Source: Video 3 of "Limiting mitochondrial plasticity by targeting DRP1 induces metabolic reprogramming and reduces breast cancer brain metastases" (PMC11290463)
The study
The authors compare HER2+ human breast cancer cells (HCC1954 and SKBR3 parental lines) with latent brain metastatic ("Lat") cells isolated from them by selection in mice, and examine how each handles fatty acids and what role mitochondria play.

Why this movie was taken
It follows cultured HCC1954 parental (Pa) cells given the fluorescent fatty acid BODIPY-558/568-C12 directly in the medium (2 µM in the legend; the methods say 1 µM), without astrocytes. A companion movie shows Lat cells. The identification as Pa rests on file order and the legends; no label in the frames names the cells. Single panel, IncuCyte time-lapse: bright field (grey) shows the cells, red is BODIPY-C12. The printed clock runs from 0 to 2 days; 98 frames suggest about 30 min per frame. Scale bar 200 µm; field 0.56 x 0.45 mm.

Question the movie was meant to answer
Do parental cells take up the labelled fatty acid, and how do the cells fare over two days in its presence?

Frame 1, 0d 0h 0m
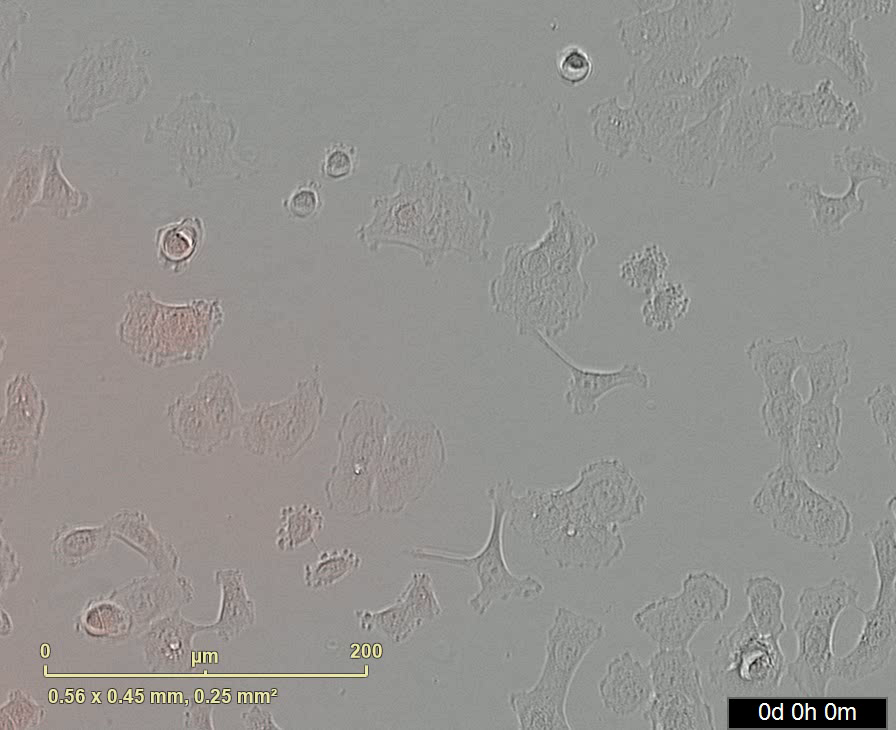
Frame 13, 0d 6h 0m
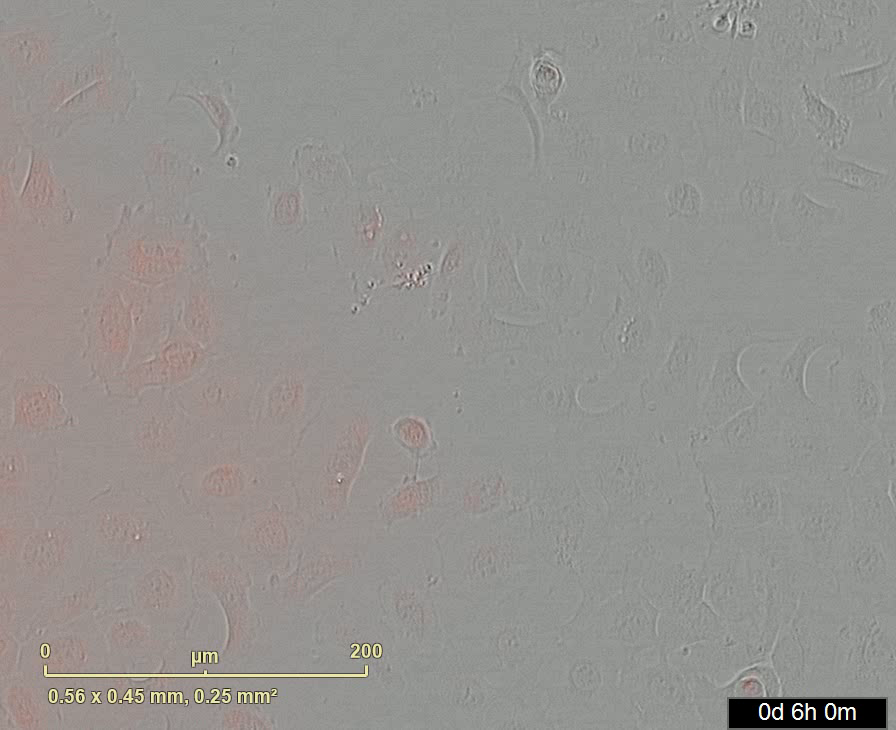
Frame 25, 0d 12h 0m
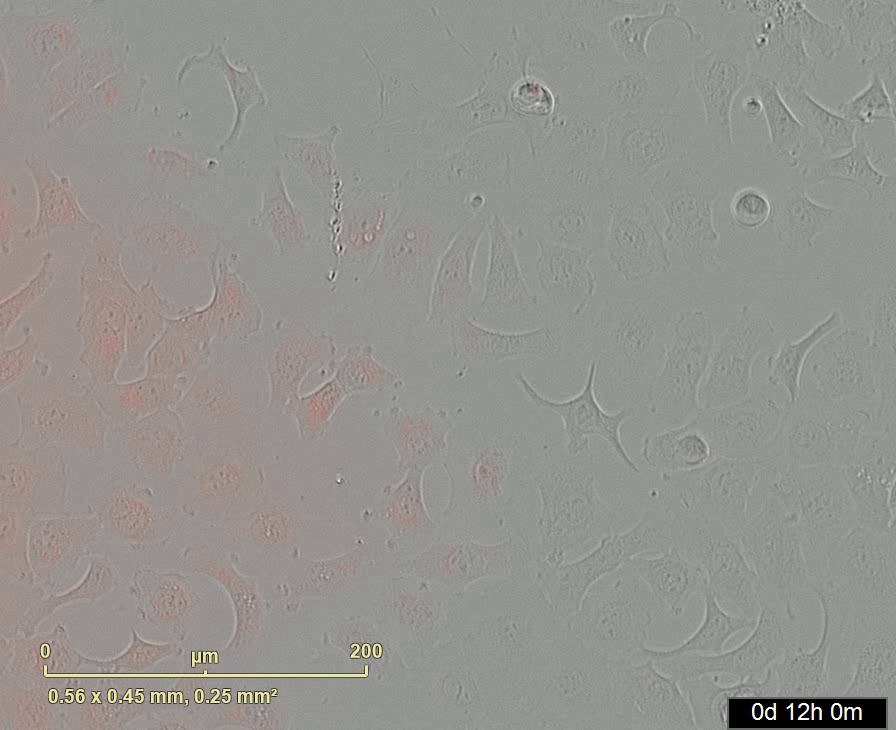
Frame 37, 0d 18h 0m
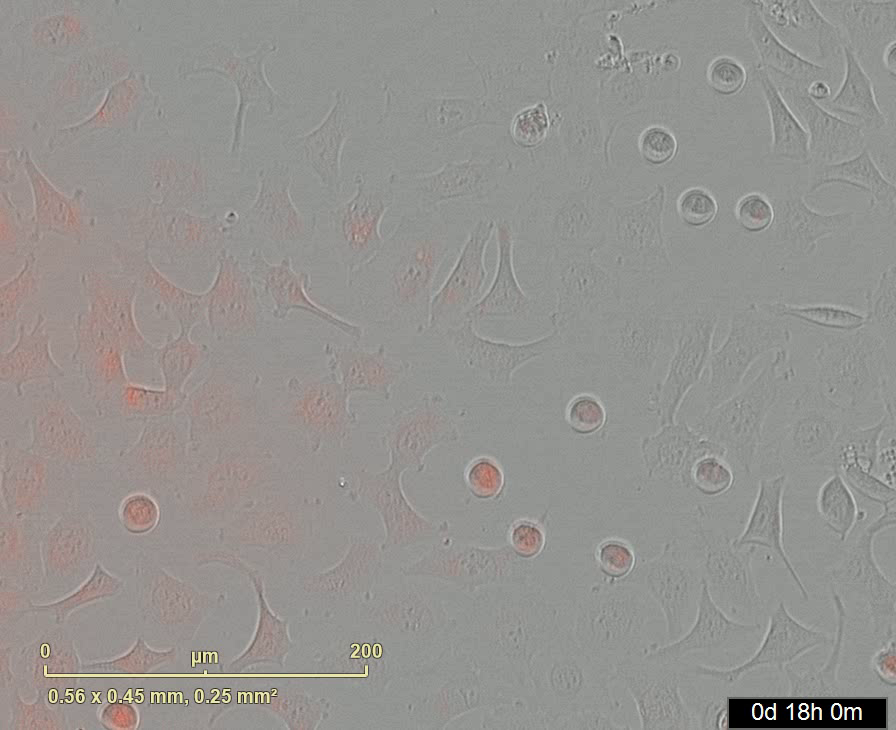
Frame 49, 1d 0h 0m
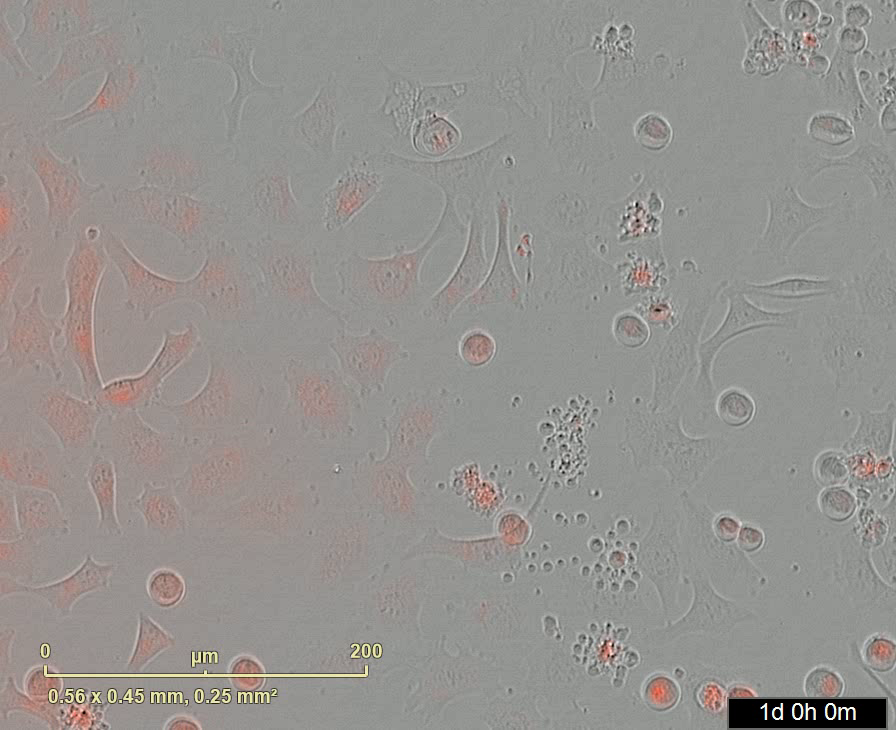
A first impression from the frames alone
Cells start rounding several times more often after 13.5 h, which a block in mitotic exit alone does not explain. Seen: the notes record only about four rounding events in the first 12 h, then roughly a dozen spheres accumulate between 13.5 and 18 h, several of them near neighbours. Established: an exit block makes rounded cells accumulate at the existing entry rate; it does not raise that rate. Inference: either plating or medium change partly synchronised the cells so that a mitotic wave arrived at 14-18 h, or a stress made interphase cells round. The notes mention similar timing in the companion movie, which would fit a shared handling trigger.

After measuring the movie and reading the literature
Cells round up far more often after 15 h
In one field of about 90 cancer cells, only four rounded up in the first 13 hours after fresh medium and dye, but at least 23 did in the next 10.5 hours, so the spheres pile up because more cells start rounding and not only because they stay round longer; the trigger is untested.

What cannot be tested comes first: no movie here lacks dye, light or medium change, and there is no chromosome marker. The cause of the pattern is therefore inference.

The pattern itself is there. The first reader noticed spheres piling up after 13.5 h and argued that cells must start rounding more often. I counted onsets instead of standing spheres, using a round-cell detector, tracks and strips and every frame to 24 h. In a field of about 93 cells there are 4 onsets (5 at most) between 0.5 and 13 h and 23-27 between 13.5 and 24 h. The rate rises five- to seven-fold. Three-hour bins read 0, 1, 2, 1, 2, 9, 8, 8, so the step is nearer 15 h and is sustained. An exit block alone would leave the onset rate flat; it does not explain this.

Are these mitoses? Three of four early spheres split. Among 23 late ones, three clearly split soon and three more show a plate-like bar. The other 17 look the same but are not proven, and on the proven ones alone the rise is not significant. Some stress rounding remains possible. At least eight spheres stay round for 4 h or more, so slower exit is a second, separate process.

Frame 1 holds about three fresh daughter pairs, so the first 13 h look like a lull more than a baseline, on thin numbers.

The other movies agree only loosely. Lat cells rise from about 9 h, but the result fails when borderline events are moved. Parental cells in coculture show no division in five frames and then five roundings in four, among about 13 cells, but they had just been replated. The red side of the main field does not round more: 7 of 39 against 20 of 54.

The likeliest cause, at about 50%, is partial synchrony from 24 h in low-serum, low-glutamine medium followed by fresh medium. The nearest paper I opened shows breast cancer cells reaching 38-41% G2/M after 8 h of glutamine return. A direct G2 pause from handling or light is the main rival. The source paper's figures of this experiment show uptake and death at 24 and 48 h, not division.

The finding is real in this one field, probably ordinary, and useful chiefly as a caution when comparing death between Pa and Lat cells.

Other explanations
1. Immediate G2 pause from cooling, light or dye, then recovery (about 25%). For: divisions in f1 cease within about an hour; PMC10620154 cites light inhibiting mitotic entry and shows longer mitosis in later entrants. Against: recovery under continued light and dye is not what cumulative damage predicts; that effect is at 488 nm, and longer wavelengths needed much higher doses.
2. Stress makes some interphase cells round (about 12%). For: 17 of 23 late spheres are not directly shown as mitotic; the rise on proven mitoses alone is not significant. Against: smooth spheres of the same size as those that split.
3. Fatty acid uptake promotes entry (about 4%). For: dye signal rises over the same hours. Against: red-side cells round late no more often, 7 of 39 against 20 of 54. This is weak, because the red patch may be uneven background and not dose.
4. Chance or local field effect (about 6%): one field, windows chosen afterwards.
5. Exit block alone at constant entry (under 3%): contradicted by onset counts.

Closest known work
Nearest opened: PMC2031881. MCF7 and Bcap37, 48 h without glutamine, then 8 h with it: G2/M 4% to 38-41%. Same: nutrient return moves breast cancer cells together towards mitosis. Differs: full withdrawal, flow cytometry, other lines. Left as new: only an unplanned rise of this kind seen live in HCC1954 in a lipid-toxicity movie, and that link is inferred.
PMC10620154 (opened): light prolongs mitosis, more for late entrants. Differs: 488 nm, RPE1, minutes.
PMC12738901 (opened): rounding-time distributions as a phototoxicity readout; warns that media and temperature shift them too.
PMC2650790 (abstract): scarce glutamine gives abortive S phase in K-ras fibroblasts.
PMC9826786 (abstract): ACC loss disturbs spindles; bears on long mitosis, not entry.
The one search for BODIPY-C12 and mitotic arrest found no such paper.

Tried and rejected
Constant entry with longer stay: rejected by onset counts. Missed early events: one-frame spheres are caught. Narrow 14-18 h wave: rejected, 8 onsets in each of the two later 3 h bins. My earlier statement that grey-side cells round as much as red-side cells was untested; measured, they round somewhat more (p = 0.064). My earlier reading that the coculture proves a shared trigger is withdrawn: few cells, replating confound. Raw sphere counts were not used as a rate. Residence times were not fitted, as spheres are lost to debris.

